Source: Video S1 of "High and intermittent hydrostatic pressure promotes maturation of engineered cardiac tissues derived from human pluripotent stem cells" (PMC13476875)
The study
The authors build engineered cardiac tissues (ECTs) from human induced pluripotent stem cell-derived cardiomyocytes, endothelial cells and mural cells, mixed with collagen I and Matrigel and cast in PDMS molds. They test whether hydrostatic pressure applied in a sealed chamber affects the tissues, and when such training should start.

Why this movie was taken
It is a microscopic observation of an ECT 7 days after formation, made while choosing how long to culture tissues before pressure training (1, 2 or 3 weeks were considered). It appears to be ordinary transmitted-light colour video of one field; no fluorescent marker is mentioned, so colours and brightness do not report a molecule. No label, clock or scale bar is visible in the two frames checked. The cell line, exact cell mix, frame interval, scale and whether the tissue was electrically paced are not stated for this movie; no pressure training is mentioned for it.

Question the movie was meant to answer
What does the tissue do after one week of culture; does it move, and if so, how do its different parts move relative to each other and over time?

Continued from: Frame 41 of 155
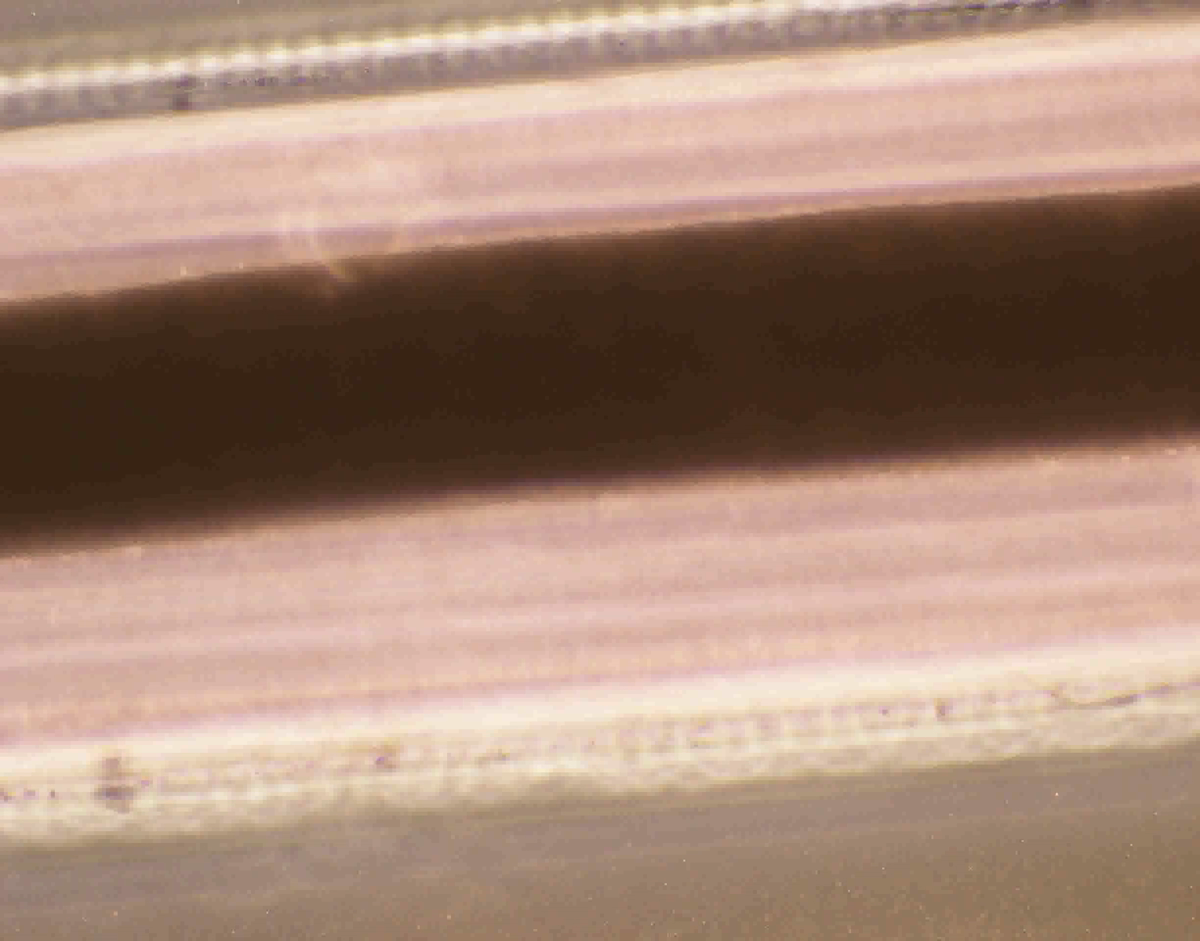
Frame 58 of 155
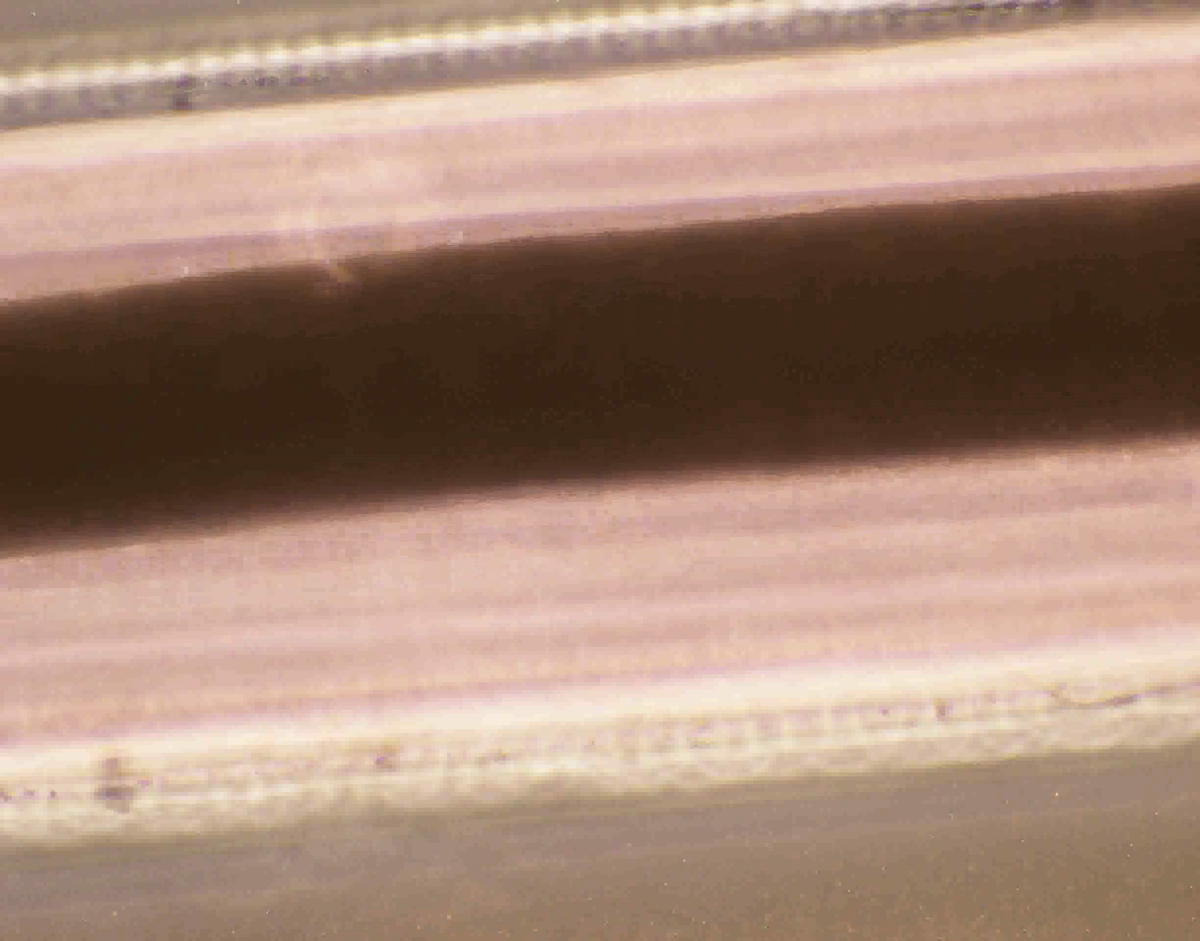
The cardiomyocytes keep the cord beating coherently, and its mechanical state has hardly changed over many cycles. At a similar phase its upper margin lies almost where it did before, its width is about the same, and a swing still takes roughly five to six frames, so coupling and excitability appear to hold without visible fatigue or compaction.

The cord descends over three steps in this cycle, fastest in the middle and slow near the low turn, and then begins to rise in the same graded way. It neither snaps in one direction nor rests clearly at either turn, so the speed of a stroke cannot identify contraction. Shape remains the better clue, because the cord again arches slightly when high and lies straighter when low, as if myosin-generated tension were taking up slack, though roll could mimic this.

The right stretch has covered more of its rise than the left as the cord nears the top, and it also leads at the start of the next rise. Such an offset is probably a stable property of this tissue, whether it comes from uneven stiffness or attachment or from slightly earlier activation there.

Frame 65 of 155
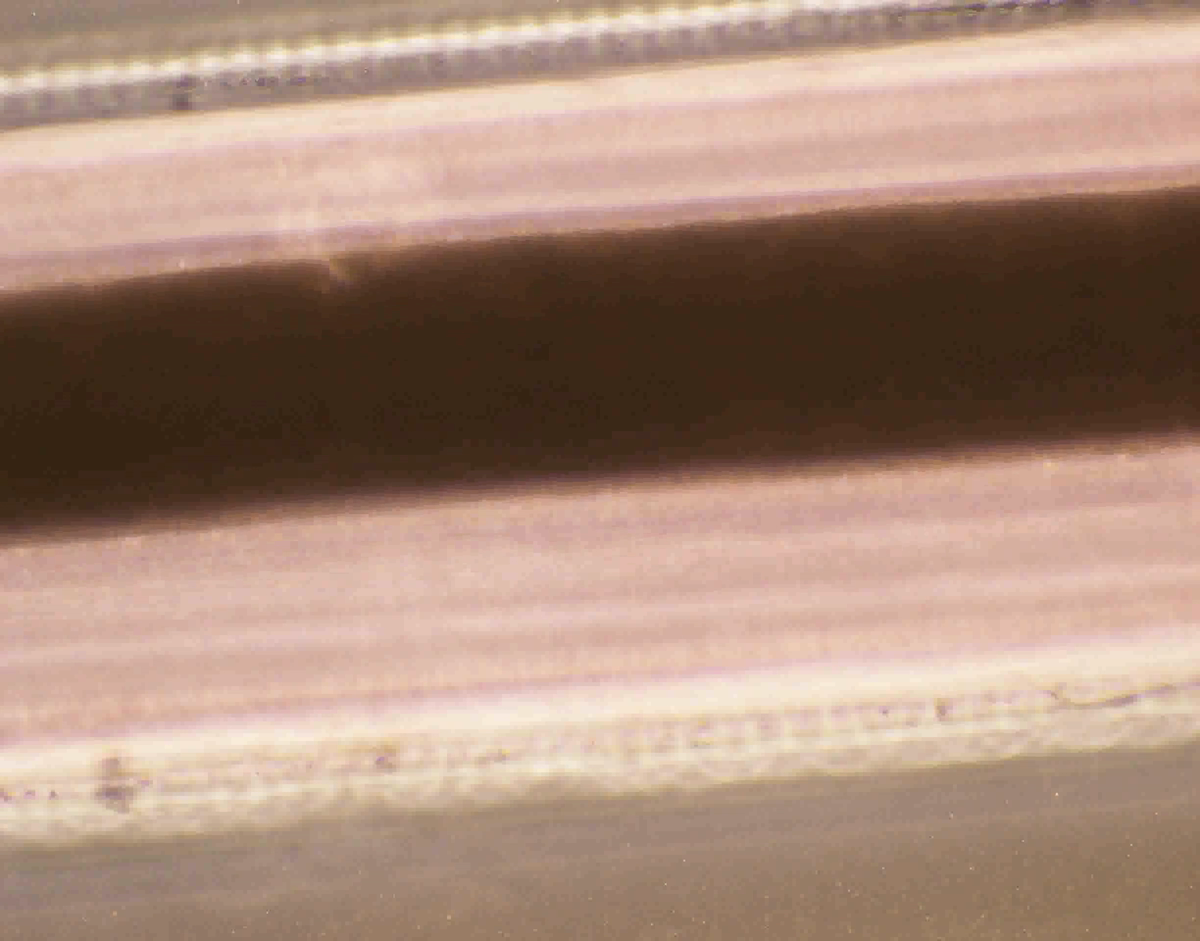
The cardiomyocytes keep the cord beating at the same pace and to the same extent. It reaches the upper wall twice, five frames apart and at nearly the same height, with a drop in between and little change in width, so nothing suggests failing excitation, lost coupling or further compaction. The drop itself is abrupt, but it spans another probable missing frame.

The right stretch leads the left around the upper turn: it levels off while the left is still rising, and the middle and right start down while the far left barely moves. The lead is small, about 4 percent of a beat from one end of the visible stretch to the other. A lead both entering and leaving the turn fits a small phase offset better than uneven relaxation alone. Excitation arriving first from the right is possible, but the cord could also pivot or recoil unevenly because of its attachments. Conduction in such tissues usually takes only a fraction of a second over millimetres, so without scale or frame interval the delay cannot be called electrical.

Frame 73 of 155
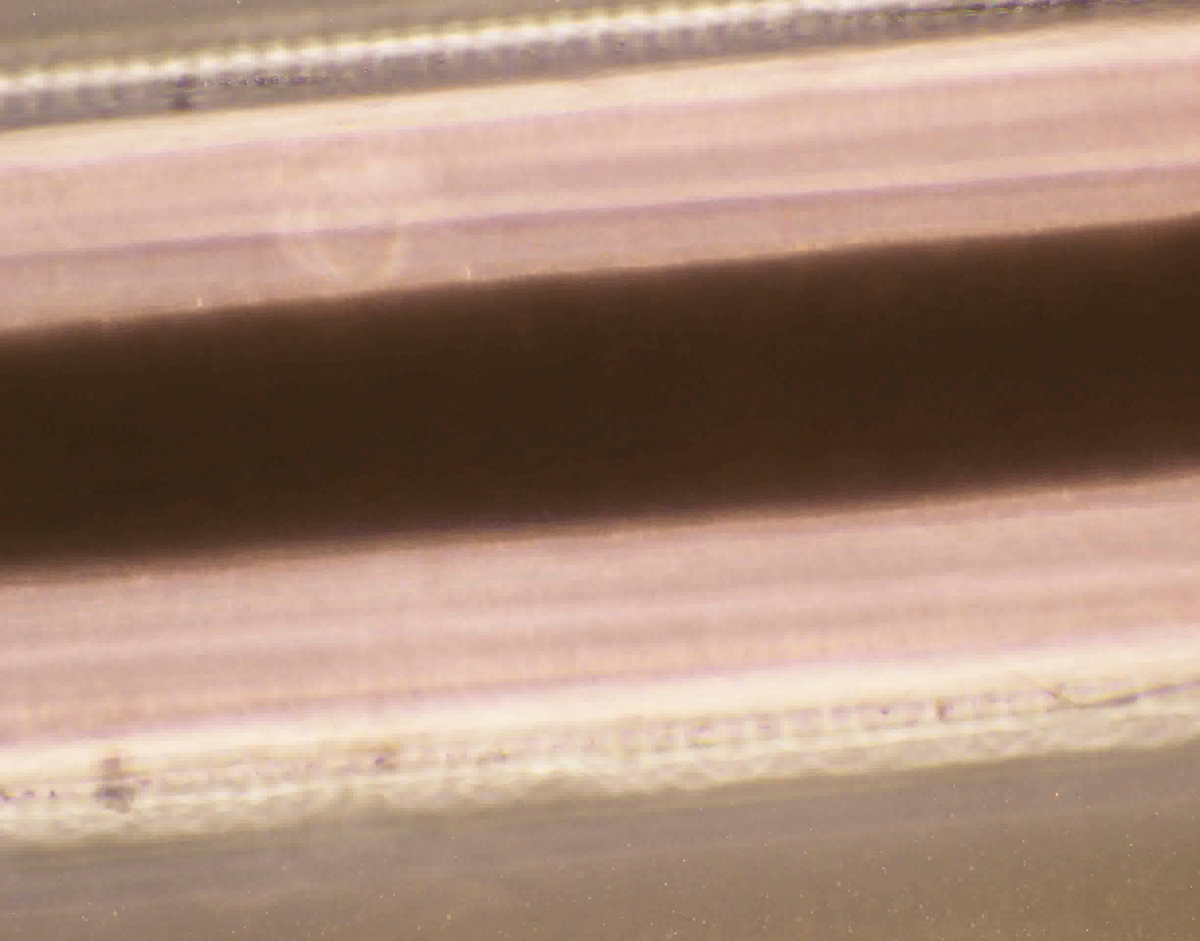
The cardiomyocytes complete another coherent beat, and its pace and extent match those before it. The cord drops from its upper extreme in two to three steps, climbs back in two, barely moves for a step at the top and then descends again over about three. The short climb includes one unusually large step, eight frames or so after the previous jump, where a video frame is probably missing. With that allowed for, rise and fall take similar times, and the apparent difference between beats need not come from the muscle. The return to almost the same low position, with width unchanged, suggests preserved force and coupling rather than fatigue.

At the lower turn, the right stretch has stopped while the left still sinks. The right-side lead thus appears at both turns, as expected from a phase offset along the cord, whether electrical or mechanical. Margin specks also keep sliding right as the sideways motion slows. That repeats the looping path and fits axial pull and sideways bowing that do not peak together, though elastic recoil could contribute.

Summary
After a week of culture, the mixed cardiac cells and their collagen–Matrigel matrix form one dense, free-lying cord that beats coherently. In earlier tissues of the same cell types and matrix, mural cells sped gel compaction, and tissues of cardiomyocytes and endothelial cells beat spontaneously after 3 to 4 days (PMC4951692), so a compact, beating cord at day 7 is expected. Calcium-triggered myosin contraction normally spreads between coupled cardiomyocytes, and the matrix links their forces. Here that activity appears as sideways bowing of about 16 to 20 percent of the cord's width and an axial slide of about 5 percent, while width changes by only about 1 percent and the mold walls stay still.

The cord beats to the end of the movie, about 27 times in 155 frames, without a missed beat. Low positions recur every 5 to 6 frames (for example frames 4, 11, 17, 73, 100, 128 and 151). One video frame seems to be missing after every seven or eight; allowing for this, the rhythm is almost perfectly even, and the abrupt strokes and uneven beats seen near frames 30, 38, 61 and 68 disappear. The extremes recur at nearly the same positions throughout, without visible fatigue or compaction. The rate in seconds is unknown.

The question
The movie answers most of it. The tissue moves rhythmically after one week: frames 7, 14 and 59 catch it high, frames 4, 17 and 73 low. Both margins move together and the visible stretches share one rhythm, as expected of a mechanically continuous, probably electrically coupled tissue. The right stretch leads the left by about 4 percent of a beat from beginning to end, and axial sliding lags the sideways swing. The visible stretch does not measurably shorten; it sways, bends slightly and slides as a unit, so length changes driving the slide probably lie partly outside the view. The movie cannot establish force, conduction, spontaneous versus paced beating, or whether one week is the best time to begin training.

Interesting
1. The cord arches when high and lies nearly straight when low, in every cycle, so the low position may be contraction taking up slack. Confidence is low, because rise and fall take equal time, neither position is clearly favoured, and roll could mimic the shape change. There is also no clear rest between beats, whereas another cord in this study pauses between beats. Faster imaging with calcium dye and a force sensor would test this; blebbistatin should leave the cord in its relaxed shape.

2. The right stretch turns slightly first. This could mean early excitation there, or uneven stiffness or attachment. Confidence is high for the offset and low for an electrical cause. Optical mapping during pacing from each end would separate them: an electrical lead should switch ends, while a mechanical one should persist.

3. Margin specks trace a loop. Bending contributes, since the upper margin slides more at the left and the lower margin more at the right, but the whole cord's slide also lags its sway, by about 6 to 10 percent of a beat. Regional timing or viscoelastic recoil could cause this. Confidence is high for the loop and low for its cause. Tracking embedded beads in three dimensions, with both mold ends in view, while changing end tension would test this.

